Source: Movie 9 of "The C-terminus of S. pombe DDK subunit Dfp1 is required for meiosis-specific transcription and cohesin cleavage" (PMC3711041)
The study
The authors use dfp1-r35, a truncation of the C-terminal zinc finger of Dfp1 (regulatory subunit of the Hsk1/Cdc7 kinase), to study the role of this kinase in fission yeast meiosis, with other meiotic mutants for comparison.

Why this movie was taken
It is one of three films (wild type, dfp1-r35, rec12Δ) of diploid cells in asynchronous meiosis. If Movie 9, the genotype is rec12Δ (no programmed double-strand breaks); if Movie 8, dfp1-r35. Green is Rec8-GFP, the meiotic cohesin, merged with transmitted light. Cells lie on an agarose pad; the methods describe deconvolved maximum projections of nine planes 0.5 µm apart. Single panel, 31 frames, about 10 min apart by the printed clock (1:50 to 6:50 h). Scale bar 10 µm.

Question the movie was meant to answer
How do the distribution and brightness of Rec8-GFP in each cell change over time during meiosis?

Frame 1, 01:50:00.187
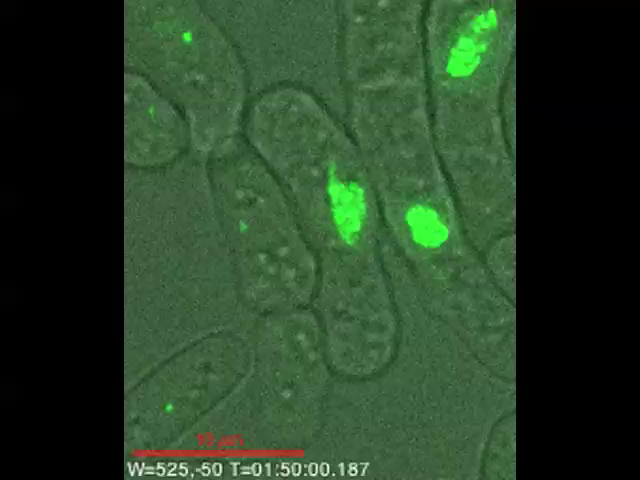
These are diploid fission yeast entering meiosis at different times, with Rec8-GFP reporting the meiotic cohesin that holds sister chromatids together. Rec8 normally loads along chromosomes around premeiotic S phase. Dynein then pulls the nucleus back and forth by its spindle pole body, where telomeres are clustered, helping homologues pair (the horsetail stage). At anaphase I, separase cleaves Rec8 on the arms, while shugoshin-PP2A protects centromeric Rec8 until anaphase II. In budding yeast the homologous Cdc7-Dbf4 kinase phosphorylates Rec8 to promote this cleavage (PMC2994640), so the film tests when Rec8 is lost and where it persists. By the order of the films, the strain is most likely dfp1-r35.

Three cells are in meiotic prophase, with Rec8 filling the whole chromatin mass. The central nucleus tapers to a point along the cell axis and the upper one is stretched and lobed, both shapes expected of horsetail nuclei under traction. The third is compact, perhaps between strokes or nearing the end of prophase; one frame cannot tell. Their signal looks saturated, which would hide modest differences in Rec8 amount.

Four neighbours each carry a single small focus, probably Rec8 at clustered centromeres. They may be early in the programme, before arm loading, or not in meiosis at all: wild-type neighbours of a meiotic cell carry the same single focus for hours. A cell past anaphase I should have two.

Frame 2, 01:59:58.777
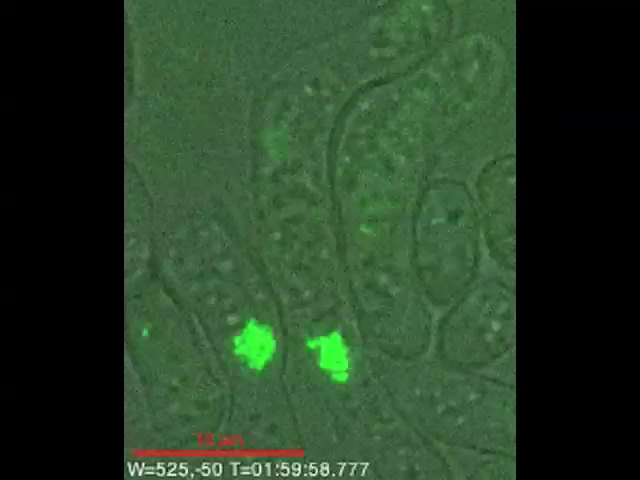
The upper prophase cell has lost nearly all its chromosomal Rec8 within ten minutes, while its two neighbours keep theirs. The field has shifted, but the cell walls still match, so the nuclei can be followed. Where that cell's lobed nucleus was, only a diffuse haze and one short streak remain. The abruptness fits separase cleaving arm Rec8 at anaphase I, with freed GFP fragments as haze and protected centromeric Rec8 as the streak. I see no clear second focus to confirm division, and a focus change could exaggerate the loss, though the neighbours stay bright. Its earlier lobing may therefore have been the end of prophase rather than horsetail traction.

The central nucleus has lost its taper and rounded up, while the formerly compact one has grown a side projection. Both have barely changed position, so traction is possible but unproven at this sampling.

The one earlier focus still in view remains single, with no arm loading yet. A neighbour newly in view shows only faint, diffuse Rec8.

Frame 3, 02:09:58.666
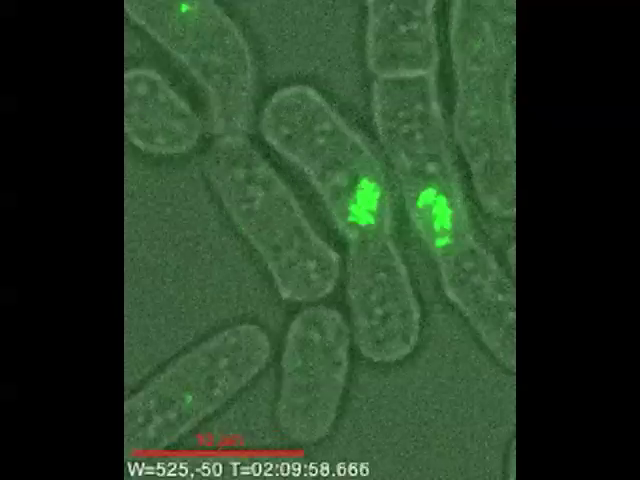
The two neighbouring prophase cells keep Rec8 on their chromatin while those nuclei change shape, so cohesin has not yet been cleaved there. The field has moved and refocused, but the pair is still recognisable by its spacing. The formerly compact nucleus is now drawn out along its cell, with a curved lobe at one end and a nearly detached clump at the other. The central nucleus has narrowed and become lobed, staying near mid-cell. Weak horsetail pulling could do this, but so could chromosomes condensing into separate bodies as prophase ends. The first cell was similarly lobed just before its loss, so I would guess the drawn-out one goes next.

The cell that lost Rec8 stays dim, with only faint haze in the part in view. Persistence through a focus change favours real loss. No paired foci confirm anaphase I.

The tracked single focus is no longer detectable, perhaps out of focus; two other cells now in view each carry one.

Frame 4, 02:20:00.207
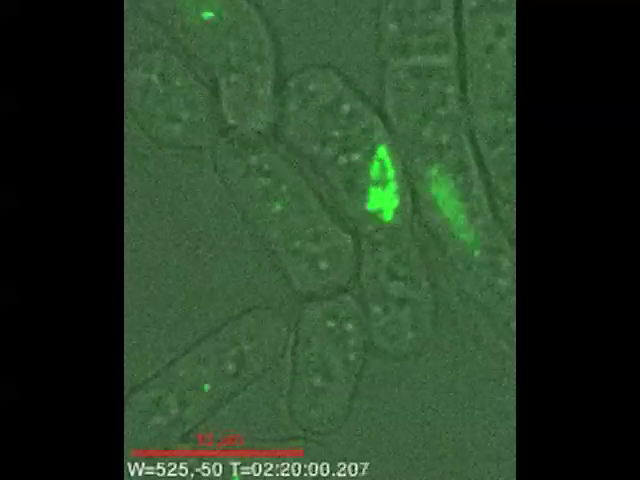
The second prophase cell has now lost its bright chromosomal Rec8, as guessed from its lobed nucleus, so cohesin is probably being cleaved there at anaphase I. Its clumps have given way to a weaker, spindle-shaped haze about 6 µm long, lying along the cell axis. Fission yeast keeps its nuclear envelope through meiosis I, so the haze may be freed Rec8-GFP fragments inside a nucleus that an elongating spindle is stretching. A small brighter point at one end could be protected centromeric Rec8 near a pole, but no clear partner marks the other end. Focus has shifted, yet the adjacent nucleus stays bright and sharp, which argues against blur alone.

That central nucleus keeps its Rec8 but has stretched by about half, with a tapered tip and strands around an unlabelled gap. Condensing chromosomes separating before anaphase would explain this, as would renewed horsetail pulling.

The two single foci have not split; one now sits in a faint halo, possibly early loading.

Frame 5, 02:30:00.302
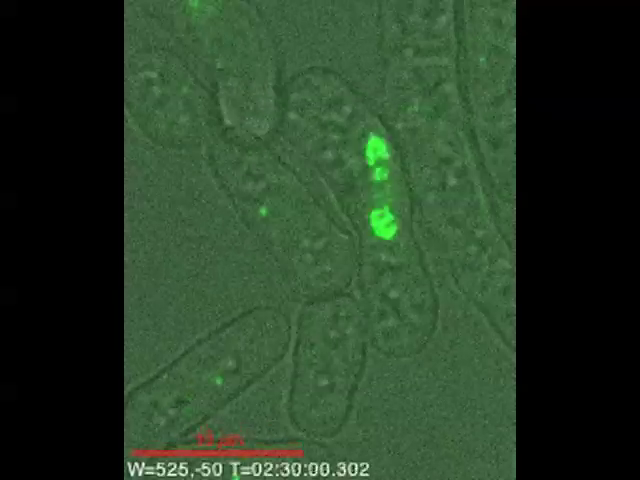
The central cell is now pulling apart its chromosomes while they still carry Rec8, before any obvious cohesin cleavage. Its single mass has become two bright bodies about 4 µm apart along the cell axis, with a smaller one lagging between them and faint nucleoplasmic haze bridging the gap. Normally, crossovers backed by arm cohesin hold homologues together until separase acts. In dfp1-r35, the likely strain, some homologues may lack crossovers and separate early, since the homologous kinase in budding yeast also promotes meiotic breaks (PMC3787542), or cleavage may lag behind the spindle. Early anaphase caught before cleavage finishes is the third possibility. A wild-type cell passes from one bright mass to two dim nuclei between ten-minute time points, whereas one rec12Δ cell keeps two bright masses for about 50 minutes. The second cell's detached clump before its loss was probably the same state. Horsetail traction now looks less likely, since it would not readily make two opposed masses.

In that second cell, the spindle-shaped haze is almost gone, consistent with cleaved Rec8 fragments being degraded, although focus has shifted.

The lower cell's focus remains single. The haloed one has become a more diffuse patch, perhaps Rec8 loading or blur, while another cell's single focus is clearer.

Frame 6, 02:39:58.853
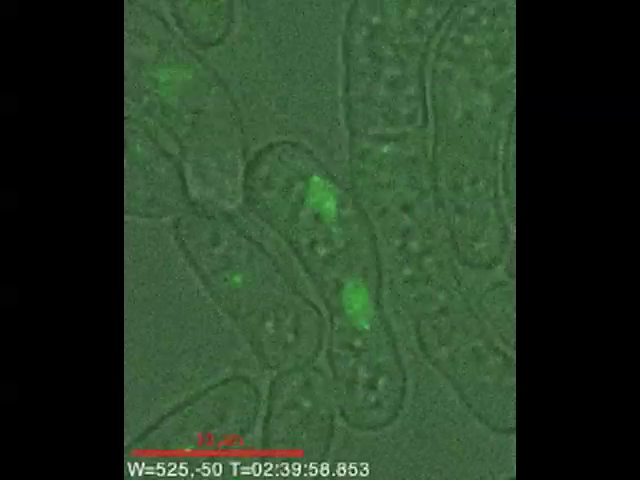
The central cell has now lost most of its chromosomal Rec8 after its chromosomes had already begun to part, which is best explained by separase cleaving arm cohesin in anaphase I. The two saturated, textured bodies have become smooth, much dimmer ovals, probably daughter nuclei holding freed Rec8-GFP fragments. They have moved from about 4 to nearly 7 µm apart, so the spindle is probably still elongating. Each oval has a brighter point near its outward-facing end, where protected centromeric Rec8 would lead toward the pole, though these points are barely above the haze. The lagging body is no longer distinct, so its chromosomes have either joined a nucleus or lost their Rec8.

A wild-type cell passes through the same pair of hazy nuclei ten minutes after a single bright mass. Cleavage here therefore follows separation by at most about twenty minutes, and the short lag could reflect weak homologue connections, slightly late cleavage, or simply ten-minute sampling.

The adjacent cell's focus remains single, now with a faint halo. The diffuse patch in the upper neighbour has not brightened, leaving Rec8 loading there unproven.

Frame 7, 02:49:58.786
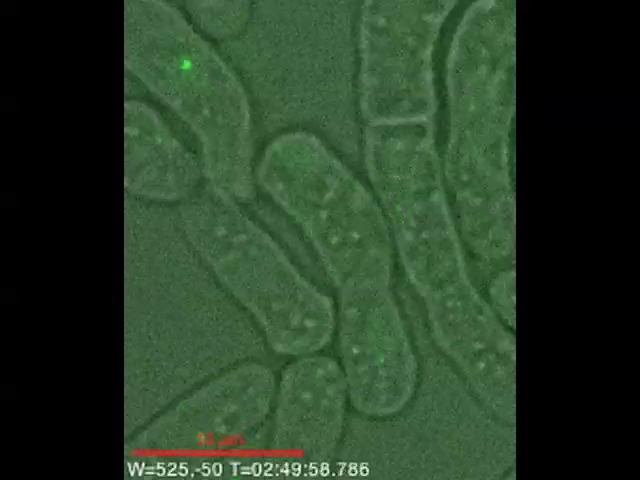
The central cell has cleared nearly all its remaining Rec8, probably by degrading the fragments separase released, while anaphase I carries its nuclei apart. Its two ovals have faded to very faint hazes near opposite cell ends. If these are the daughter nuclei, they have moved from nearly 7 to about 12 µm apart, as anaphase B spindle elongation would do. A tiny point persists in the lower haze, possibly protected centromeric Rec8, but its partner is not visible. The focal plane has shifted, so the extent of loss is uncertain. However, the second cell also faded within about ten minutes of its hazy stage, making rapid turnover plausible.

The upper neighbour's diffuse patch is now one sharp, bright focus, so it was more likely blur than early Rec8 loading, as I had suggested. That cell still looks like one with Rec8 confined to clustered centromeres. The adjacent cell's single focus has vanished without splitting; defocus is likelier than cleavage.

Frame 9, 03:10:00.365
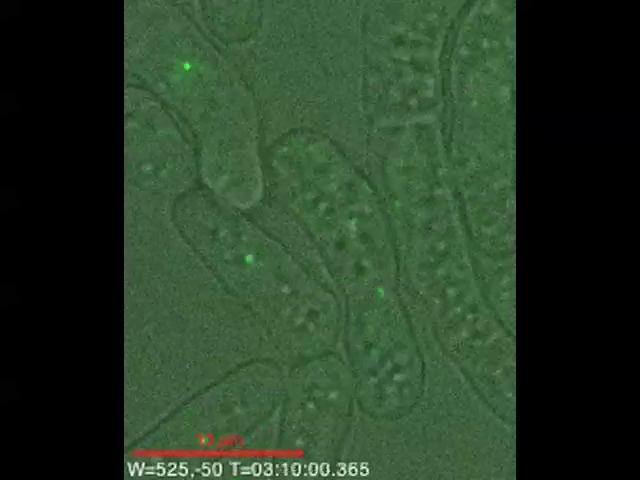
The central cell has probably finished anaphase I, and its lower daughter nucleus appears to be relaxing back from the cell end. The tiny Rec8 point there has become a clear single focus, lying about 4 µm closer to mid-cell. Most of that shift came in the first ten minutes, as expected if the spindle disassembles and stops pushing the nucleus outward. The focus is probably centromeric Rec8 shielded by shugoshin-PP2A, which would keep sister centromeres joined until meiosis II. A different spot coming into focus could mimic this return, and no convincing partner marks the upper nucleus, so retention in both products is unproven.

The adjacent cell's single focus has reappeared after two time points without it, supporting defocus over cleavage. The upper neighbour's focus persists with only a faint surrounding haze. Both cells still look as if Rec8 is confined to clustered centromeres, with no clear arm loading or splitting.

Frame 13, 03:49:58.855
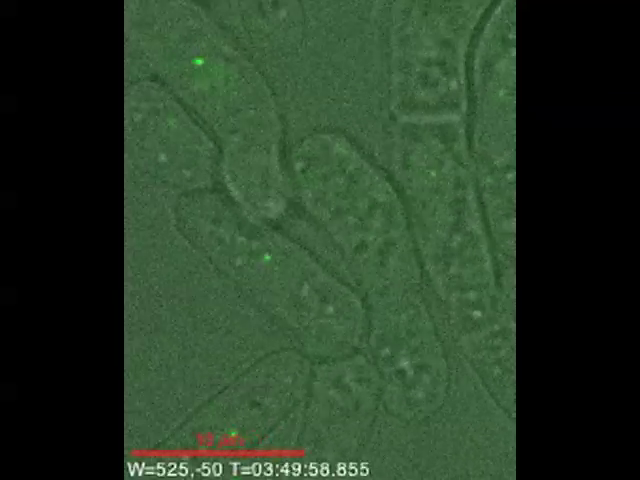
The central cell has probably entered anaphase II, when shugoshin-PP2A protection ends and separase can cleave the remaining centromeric Rec8. At about 3:20 a weaker second focus shows briefly, roughly 3.5 µm from the first. That tentatively answers my earlier doubt: both meiosis I nuclei may have kept a centromeric cluster and returned toward mid-cell. The upper focus then disappears. The lower one fades, stretches slightly and is gone by 3:50, 70 to 80 minutes after arm Rec8 was lost. A wild-type cell loses its two clear foci about an hour after arm loss, so this timing looks near normal, although depth and bleaching may contribute and four nuclei are not visible.

In the second cell, just below the septum, a faint Rec8 point appears from 3:20, about 5.5 µm toward the septum from its last hazy nucleus. It is probably centromeric Rec8 kept in one meiosis I product, though no partner is seen at the other end and a granule is not excluded.

The upper neighbour's bright focus switches sides of the faint haze between time points. If the haze is nucleoplasmic Rec8, microtubules are probably moving the centromere cluster about the nucleus at its spindle pole body. The adjacent cell's focus only flickers, without lasting splitting.

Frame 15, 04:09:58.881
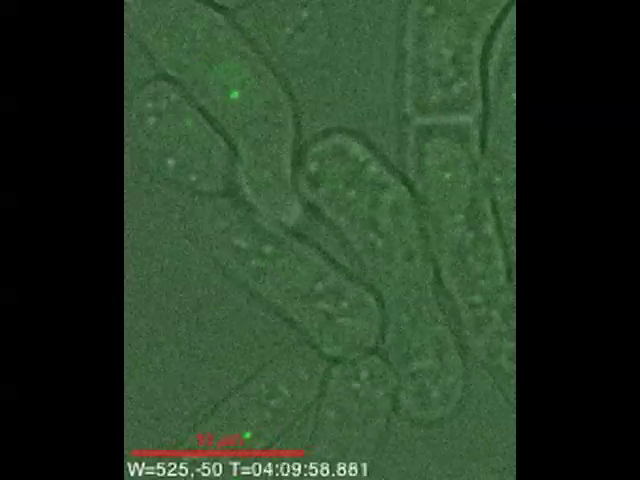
The upper neighbour keeps Rec8 confined to one centromere cluster that moves around an otherwise stationary nucleus, so it has probably not entered meiotic prophase. Allowing for field drift, its focus crosses about 1.5 µm through the faint haze in the first ten minutes and about 1 µm further in the next ten, while the haze barely moves. In mitotic interphase, centromeres sit at the spindle pole body (PMC5017736), so microtubules pushing on that body could rock the nucleus like this. Centromeres leaving the pole as telomeres gather, at meiotic entry, remain possible, but the nucleus is not sweeping and the haze has not clearly brightened.

The central cell remains without a focus for another 20 minutes, favouring completed centromeric Rec8 loss over flicker, although no four nuclei or spores confirm meiosis II. The second cell still shows its faint point below the septum, now within a paler rounded area that is probably a nucleus, so its centromeric Rec8 seems to outlast the central cell's.

The adjacent cell's focus is missing at both new time points. It returned after a similar gap before, so cleavage is unproven. The lower cell's focus dimmed and recovered without splitting.

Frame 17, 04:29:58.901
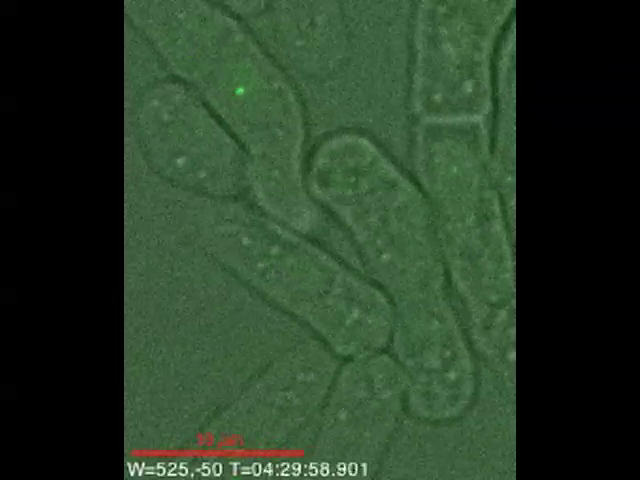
The upper neighbour still shows no arm cohesin, and its centromere cluster keeps rocking rather than sweeping along the cell. Its single Rec8 focus moves about 1.3 µm to the far side of the faint haze by 4:20, then about 1 µm back by 4:30, while the haze stays nearly in place. That reversal fits a nucleus rocked by microtubules acting on the spindle pole body. It weakens my suggestion of centromeres leaving the pole, which should not simply undo itself.

The second meiotic cell, below the septum, keeps a faint point in a pale, rounded, probably nuclear area. Its arms lost Rec8 by 2:20, so centromeric Rec8 has apparently lasted more than two hours in one meiosis I product, longer than in the central cell. Late or failed cleavage at meiosis II would explain this, but the point is weak and lacks a visible partner.

The lower cell's focus dims, then is gone by 4:30 without splitting. Drift toward the overlay and defocus could hide it, so cleavage is unproven.

The central cell shows a clearer rounded, mottled domain at its upper tip. Early spore compartments are conceivable, but the outlines sharpened with focus, and Rec8 gives no sign of four nuclei.

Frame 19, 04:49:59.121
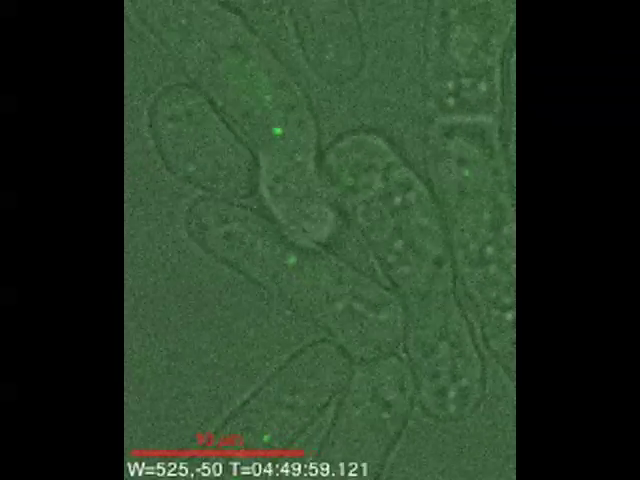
The upper neighbour moves its centromere cluster about 1.5 µm in each interval, both times toward the cell tip beside the central cell, reaching roughly 3 µm in all after allowing for drift. By 4:50 the focus lies ahead of the faint haze by 2.5 to 3 µm, so microtubules may be repositioning the nucleus by its spindle pole body. Horsetail movement could also begin like this, but in wild type horsetail nuclei carry Rec8 across all their chromatin and telomeres normally lead, whereas here Rec8 remains a single focus. The haze looks longer and slightly brighter, though refocusing could do that.

The adjacent cell's focus returns, first as a blurred patch and then as a point, and the lower cell's focus is back too. Both losses were therefore probably defocus, not cleavage. The second meiotic cell, below the septum, shows a clearer single point in its probable nucleus, two and a half hours after arm loss, which strengthens the case that centromeric Rec8 is retained there. None of these foci has split.

The central cell's tip domain has broken up into granular texture, giving no further support for spores.

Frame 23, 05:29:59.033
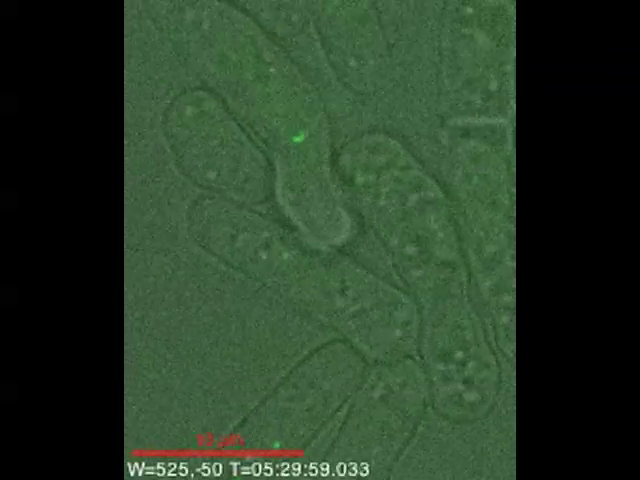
The upper neighbour still confines Rec8 to one centromere cluster, and its nucleus seems to have settled rather than begun horsetail sweeps. Allowing for drift, its focus only shuttles by about 1 µm, back by 5:20 and forward by 5:30, ending near its 4:50 position. Microtubules may still be rocking the nucleus, but ten-minute sampling would miss faster strokes. The haze has neither followed the focus nor clearly brightened, so there is no evidence of arm loading, and the haze may not be the nucleus at all.

At 5:30 the focus becomes a short curved streak, under 1 µm long, with a weaker end. The centromeres may be loosening from their cluster, or the focus may simply have moved during the z-stack.

The second meiotic cell keeps its faint point in the pale area below the septum, three hours after losing arm Rec8, again without splitting.

The adjacent cell's focus weakens steadily after 5:00. The two pale points at 5:30 look more like granules than separated centromeres, and because this focus has recovered before, cleavage remains unproven. The lower cell's focus stays single.

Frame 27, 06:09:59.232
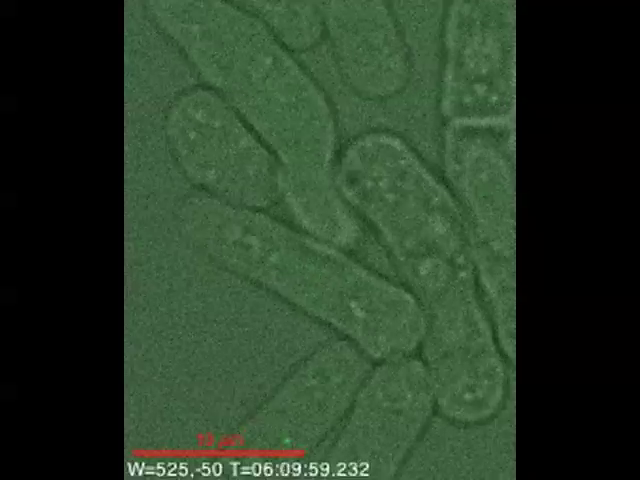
The upper neighbour's Rec8 cluster loosens and then drops out of detection, although it never passed through an arm-loaded stage. The focus travels back along the cell by about 1 µm per interval to 5:50. It becomes a bent streak, then a point with a diffuse patch at 5:50, then a dimmer patch nearly 2 µm long at 6:00, and is absent at 6:10. Centromeres dispersing as Rec8 is lost, as a nuclear division would require, could produce this sequence, but the focal plane shifted at 5:50 to 6:00, and blur would also spread and dim a point.

The second meiotic cell's point below the septum is still visible to 5:50 and is faint or gone by 6:10, so any final Rec8 loss there coincides with the focus change. The pale area around it now has a smooth oval outline separate from the cell wall, perhaps a nucleus or a developing spore.

The adjacent cell's focus is a weak single point at 5:40, then gives way by 6:00 to faint mid-cell haze, perhaps nucleoplasmic Rec8 or simply a refocused nucleus. The lower cell's focus vanishes at 5:50 but returns, weaker and unsplit, again favouring defocus over cleavage there.

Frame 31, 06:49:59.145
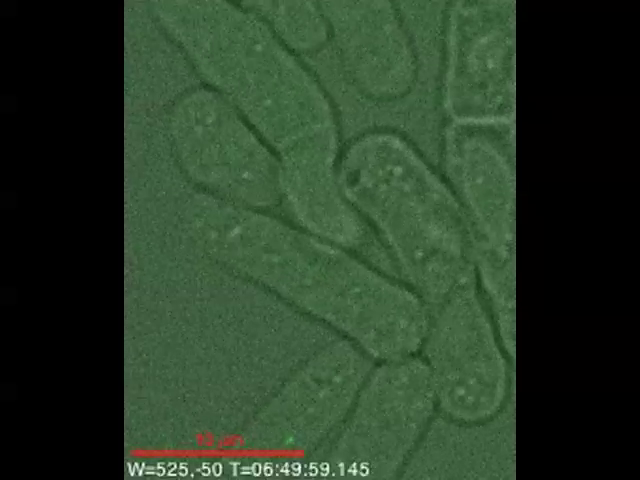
The upper neighbour is probably finishing a mitotic division, not meiosis, because a thin line across it, hinted at by 6:40 and clear at 6:50, looks like a septum. Its outline is continuous with the cell followed throughout, and the line lies about 1 µm from where its Rec8 focus sat between 4:50 and 5:30, as expected if the nucleus marks the division plane. Fission yeast in meiosis do not normally septate, so its Rec8 loss around 6:00 to 6:10 probably accompanied mitosis and its earlier movements were not meiotic. Refocusing also sharpens outlines, so one line is not proof, but a single-focus neighbour in the wild-type film septates too.

The central meiotic cell now looks divided, with a curved boundary separating its granular upper part from a smoother, tapered lower compartment. The second meiotic cell keeps its smooth oval outline. Both may be forming spores, though neither shows four compartments and overlapping neighbours could contribute to the outlines.

The adjacent cell shows only pale specks and haze no brighter than its granules, so its focus has not convincingly returned. The lower cell keeps one unsplit focus, so its Rec8 persists to the end. No new cell loads arm cohesin or enters anaphase I.

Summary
Rec8 cohesin holds sister chromatids together. In meiosis, separase normally cleaves it on chromosome arms at anaphase I and at centromeres at anaphase II. The strain is most likely dfp1-r35. Three cells began in prophase with Rec8 across their chromatin and lost it one after another: by 2:00, 2:20 and 2:40. The central cell shows the sequence best. Its nucleus elongated at 2:20, and at 2:30 its chromosomes were separating while still bright with Rec8. By 2:40 they had become dim, smooth ovals, probably nuclei containing freed fragments, which had nearly faded by 2:50. One focus, probably protected centromeric Rec8, was clear at 3:10 and gone by 3:50, consistent with anaphase II. A weak partner appeared only around 3:20. The second cell regained a faint single point, probably centromeric Rec8 in one meiosis I product, visible from 3:20 to about 5:50. Late outlines in both cells suggest compartments, but four nuclei or spores were never seen.

Neighbouring cells kept Rec8 in a single focus, sometimes lost to defocus, and never clearly loaded their arms. One lost its focus around 6:00–6:10 and probably septated by 6:50. Another still had its focus at the end.

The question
Partly. Rec8 starts bright and chromosome-wide (1:50), is divided between separating masses (2:30), falls abruptly to nuclear haze (2:40), and finally is confined to a small focus (3:10) that disappears by 3:50. Abrupt arm loss is well supported, because adjacent nuclei stayed bright when the first two cells dimmed. The wild-type film shows the same haze stage, then two clear foci lost about an hour after arm cleavage. Here arm loss looks equally abrupt, centromeric loss in the central cell takes a similar 70 to 80 minutes, but the second cell's faint point lasts more than three hours. That could mean delayed centromeric cleavage in some mutant cells, but it rests on one weak focus. Initial arm loading was never captured. Saturation, changing focus, possible bleaching, few cells and ten-minute sampling prevent reliable comparison of Rec8 amounts or timing.

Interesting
1. The central cell's chromosomes separated, with a lagging body, while still loaded with Rec8 (2:30). Homologues lacking crossovers, slightly late cleavage, or lucky sampling could explain it; one rec12Δ cell holds two bright masses for about 50 minutes. Confidence is moderate for the order, low for the cause. Fast imaging with spindle-pole and homologue-specific markers, comparing wild type, dfp1-r35, rec12Δ and separase-defective cells, would test it.

2. The second cell's faint point persisted long after arm loss, while the central cell's disappeared. Centromeric Rec8 may escape cleavage in some dfp1-r35 cells, stalling meiosis II. Confidence is low, because a granule is not excluded. Centromere and shugoshin markers with spore counts would test it.

3. Single Rec8 foci persisted for hours without arm loading, including in a cell that probably septated, and wild-type neighbours do the same. These cells probably hold low levels of centromeric Rec8 without being committed to meiosis. Confidence is high for persistence, moderate for the explanation. Meiotic-commitment and septum markers could distinguish this from a return to mitosis.

4. Haze replaced chromosomal Rec8 and faded within about ten minutes, in wild type as well, suggesting rapid degradation of cleaved fragments. Confidence is moderate, given the focus changes. Non-cleavable Rec8, proteasome or N-degron pathway mutants would test this.

